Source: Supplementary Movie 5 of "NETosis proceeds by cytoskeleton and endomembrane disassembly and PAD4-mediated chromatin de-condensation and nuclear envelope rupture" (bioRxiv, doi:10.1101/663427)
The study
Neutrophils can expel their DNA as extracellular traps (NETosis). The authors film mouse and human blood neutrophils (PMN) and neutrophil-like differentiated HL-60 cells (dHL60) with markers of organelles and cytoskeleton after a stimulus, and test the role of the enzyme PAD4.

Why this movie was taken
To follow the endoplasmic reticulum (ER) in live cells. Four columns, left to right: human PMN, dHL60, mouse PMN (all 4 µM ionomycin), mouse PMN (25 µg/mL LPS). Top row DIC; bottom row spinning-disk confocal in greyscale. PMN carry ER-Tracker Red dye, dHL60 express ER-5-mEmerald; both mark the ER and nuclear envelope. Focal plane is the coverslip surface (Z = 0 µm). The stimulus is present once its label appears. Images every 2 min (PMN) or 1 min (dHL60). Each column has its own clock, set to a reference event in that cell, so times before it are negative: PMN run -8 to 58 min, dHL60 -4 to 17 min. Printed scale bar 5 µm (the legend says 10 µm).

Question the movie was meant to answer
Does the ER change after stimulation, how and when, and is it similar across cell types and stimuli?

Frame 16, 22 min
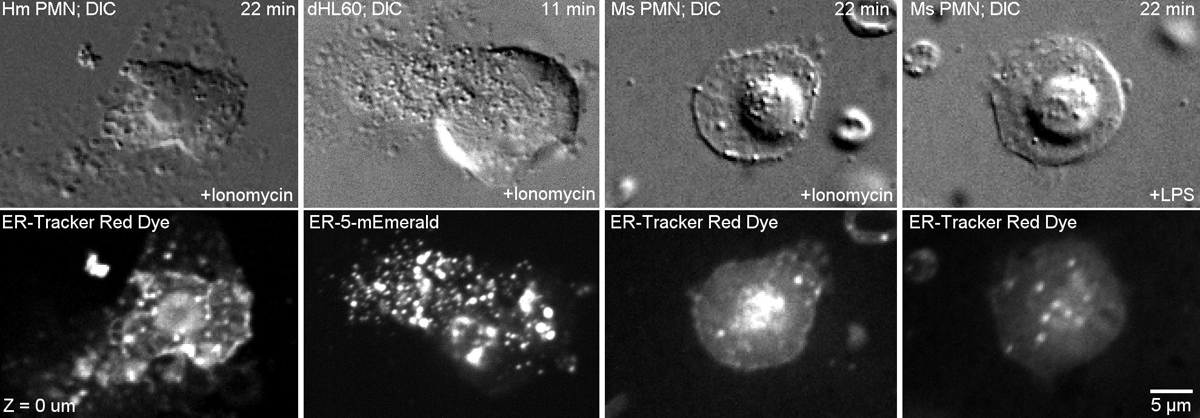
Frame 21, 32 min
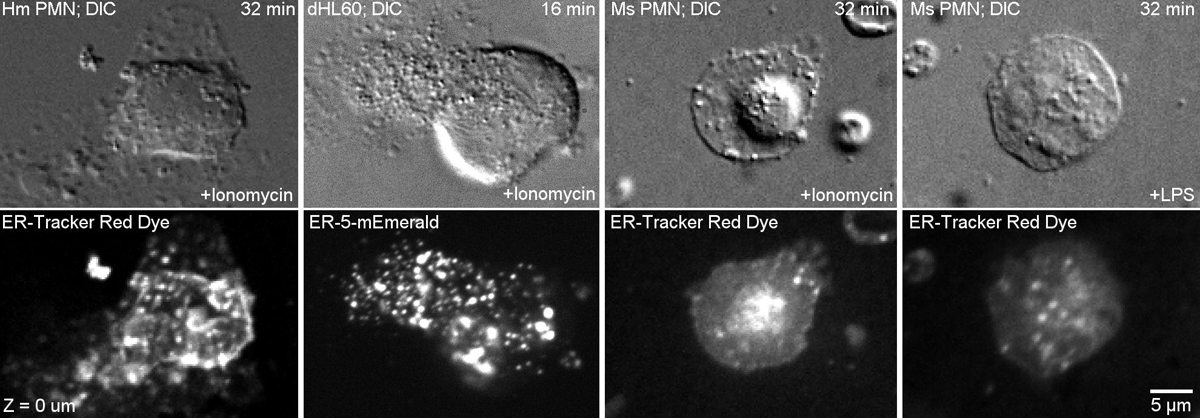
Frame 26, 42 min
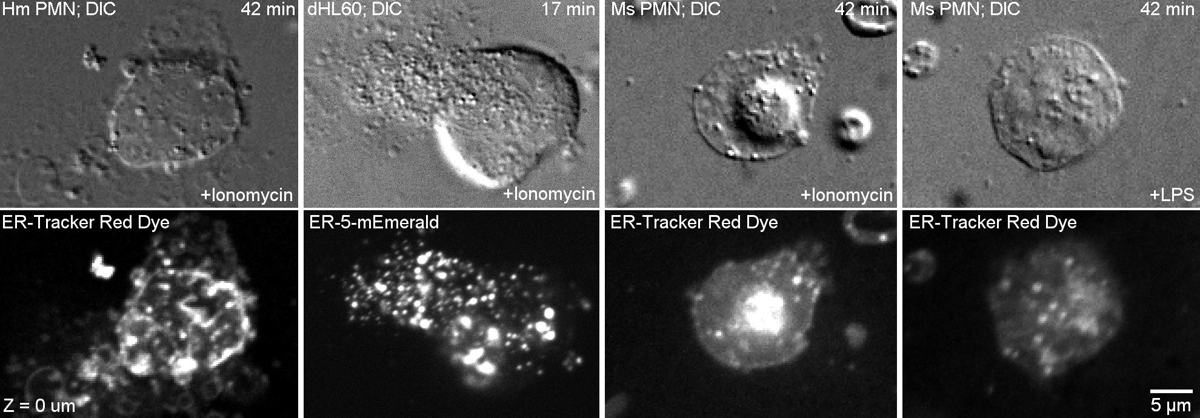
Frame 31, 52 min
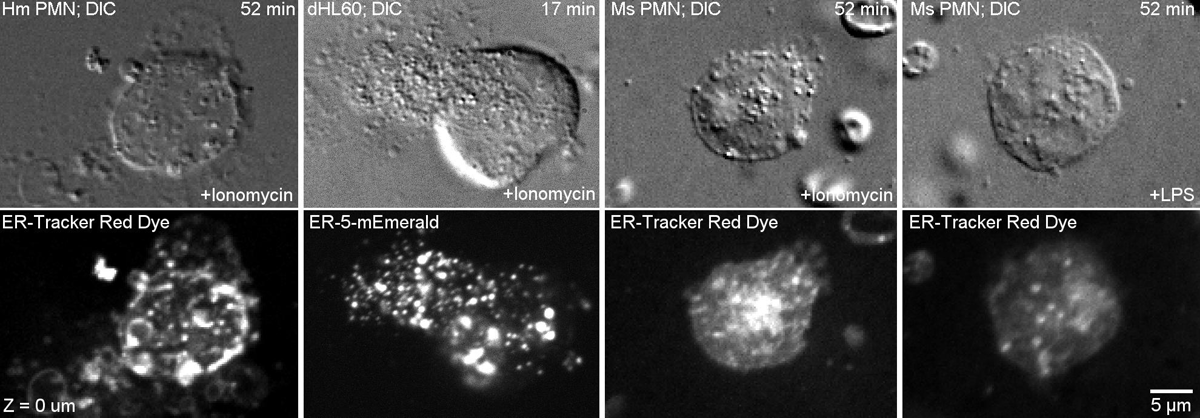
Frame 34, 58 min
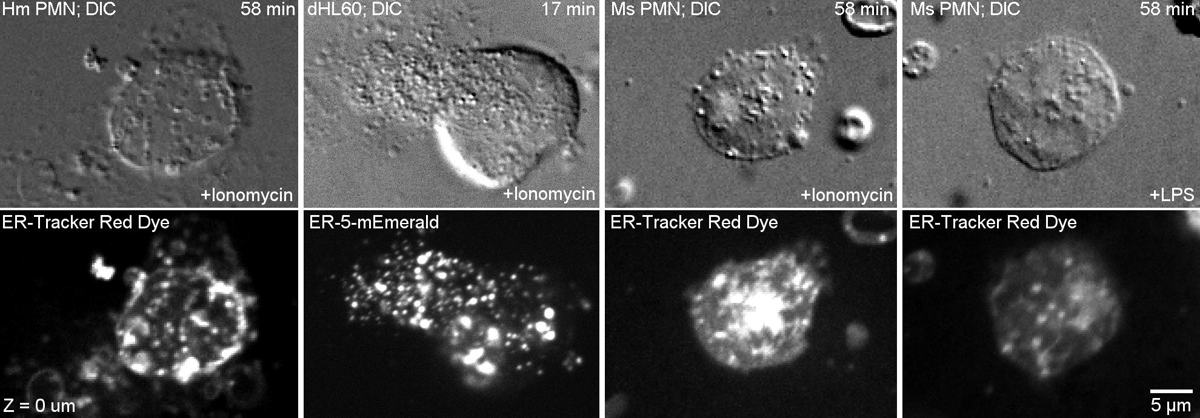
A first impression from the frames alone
Nuclear membrane seems to recoil into persistent curls instead of dispersing after rupture. Seen: the rounded ER-Tracker body at 24 min is replaced by 26 min with a smaller angular piece on one side of its former area. A separate loop appears near the cell edge at 26-28 min. The central piece brightens into a comma-like curl, opens into a longer fold near 38-46 min, and then shortens. The other becomes a C-shaped arc merged with the margin. Inference: torn envelope sheets recoil and roll up, perhaps with residual lamina or intrinsic curvature. The asymmetry suggests tearing at one side rather than general dissolution. This differs from the ER, which became dots.

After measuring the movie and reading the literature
Torn nuclear membrane lingers as curved shreds
When the nucleus of one dying human neutrophil burst, its membrane tore open within a few minutes and curved pieces stayed for at least half an hour, but no movie we opened shows the pieces springing back and rolling up.

Two things are missing. This cell has no inner-membrane or lamin label and no full Z stack, so the identity of the curls is inferred; and rolling up was demonstrated in none of the five ruptured, envelope-labelled cells I could examine.

The reader's description holds for its one cell. The round ER-Tracker-bright nucleus present at 24 min is gone by 26 min. The pattern change over that step (0.88) far exceeds any other from 8 to 58 min (at most 0.34). It coincides with loss of nuclear relief in DIC and is not drift or a repeated frame. The central piece becomes a comma, then a fold of 5-6 um, and shrinks to 2.6 um by 58 min; a second arc joins the cell margin. Brightening is partly clipped and cannot be measured.

Movie 6 shows the same cell 3 um higher, with DNA. The space enclosed by the ring is steady at about 23-24.5 um2 until 24 min, visibly broken at 26, and open from 28 min; several pieces remain to 116 min. I infer that the curls are torn envelope. Against a full match, the central curl does not superimpose on the pieces above it, and the marginal arc may include ER or plasma membrane.

The proposed mechanism does worse. Retraction from the gaps is real and already stated by the authors. Rolling is not shown: the clearest Lap2beta remnant, which also carries lamin B1, opens from a radius of 32 to about 40 px. A curved sheet cut by a thin section would look the same. One-sided tearing is contradicted here by several marked rupture sites. Persistence is common (5 of 5), but long curved sheets are not (3 of 5): a dHL60 cell with an ER label ends as clumps, and a mouse cell as peripheral lumps and a short bar. So 'membrane stays as sheets while ER becomes dots' is not general. One observation favours later curling: in Fig. S2B an LPS-treated mouse cell has rings that exclude DNA at 144 min, but what those rings are is unknown. PAD4 knockout is not an absolute control, since some knockout cells rupture (Fig. 5C).

The source paper shows this cell in Fig. 2H, with remnants at 88 min. Earlier work saw lamin B1 torn at one or several places (PMC6138659); later work saw LBR and nesprin-1 remnants (PMC11384698). What is left is a small description of one cell. Lap2beta and lamin in 3D, or correlative EM, would tell stiff shells from rolled sheets.

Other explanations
1) Elastic recoil and rolling up from intrinsic curvature or residual lamina: 0.15. Cause untested. For: comma and C shapes; retraction from the gaps between frames 2 min apart; in Fig. S2B (LPS mouse cell) ER-Tracker rings that exclude DNA are present at 144 min, one closed and one nearly closed, so pieces might later curl and close (1 cell, two time points, ring identity unknown). Against: the Lap2beta cup in Movie 7 opens, fitted radius 32 px to about 40 px (about 3.5 to 4.3 um by its bar) from 11 to 45 min; Movie 6 Lap2beta pieces look flattened or forked, though fits on them diverged and decide nothing. 
2) Optical section: a curved sheet collapses or is pushed into the Z = 0 plane: 0.5 as a contributor, not exclusive; nuclear relief is lost in DIC at that moment. 
3) Other ER, plasma-membrane folds or vacuole membrane: 0.15 for the central curl, 0.35 for part of the marginal loop, which touches the bright margin. 
4) Dye aggregation or photodamage: under 0.05; timing is locked to opening of the ring.

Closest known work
Nearest: the source preprint (10.1101/663427; passages and figures opened; published as PNAS 2020, PMC7132277, tried, not in the open collection): same cell, same rupture and retraction; remnant shape not analysed. PMC6138659 (passages opened): lamin B1 layer tears on at least one side, often at several places, as chromatin swells, then decomposes; fixed cells, no curls described in what I read. PMC11384698 (passages opened): nesprin-1 and LBR disintegrate, with remnants of both on NETs and LBR fragments lingering after PMA; fixed cells, no live shape. PMC7529418, PMC8928808 and PMC7028370 were not opened. Left as new: only a description of how the pieces in one cell change shape and shrink over 32 min.

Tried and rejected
Drift, duplicated frames and splice as causes. First drift script failed, replaced. A global threshold merged the central piece with the margin before 36 min, so earlier lengths are not used. Brightness growth dropped because of saturation. Z = 0 on Z = +3 overlay used only for approximate position; it did not superimpose the central curl. Circle fits on forked Lap2beta pieces diverged; the last Movie 7 fit (51 min, 47 px) is unreliable because the segmented area dropped. In a check the largest 'piece' is the rim network, so its length is not a fragment length, and counts vary with threshold. Mouse columns of Movie 5 are too blurred at Z = 0 to test for curls.

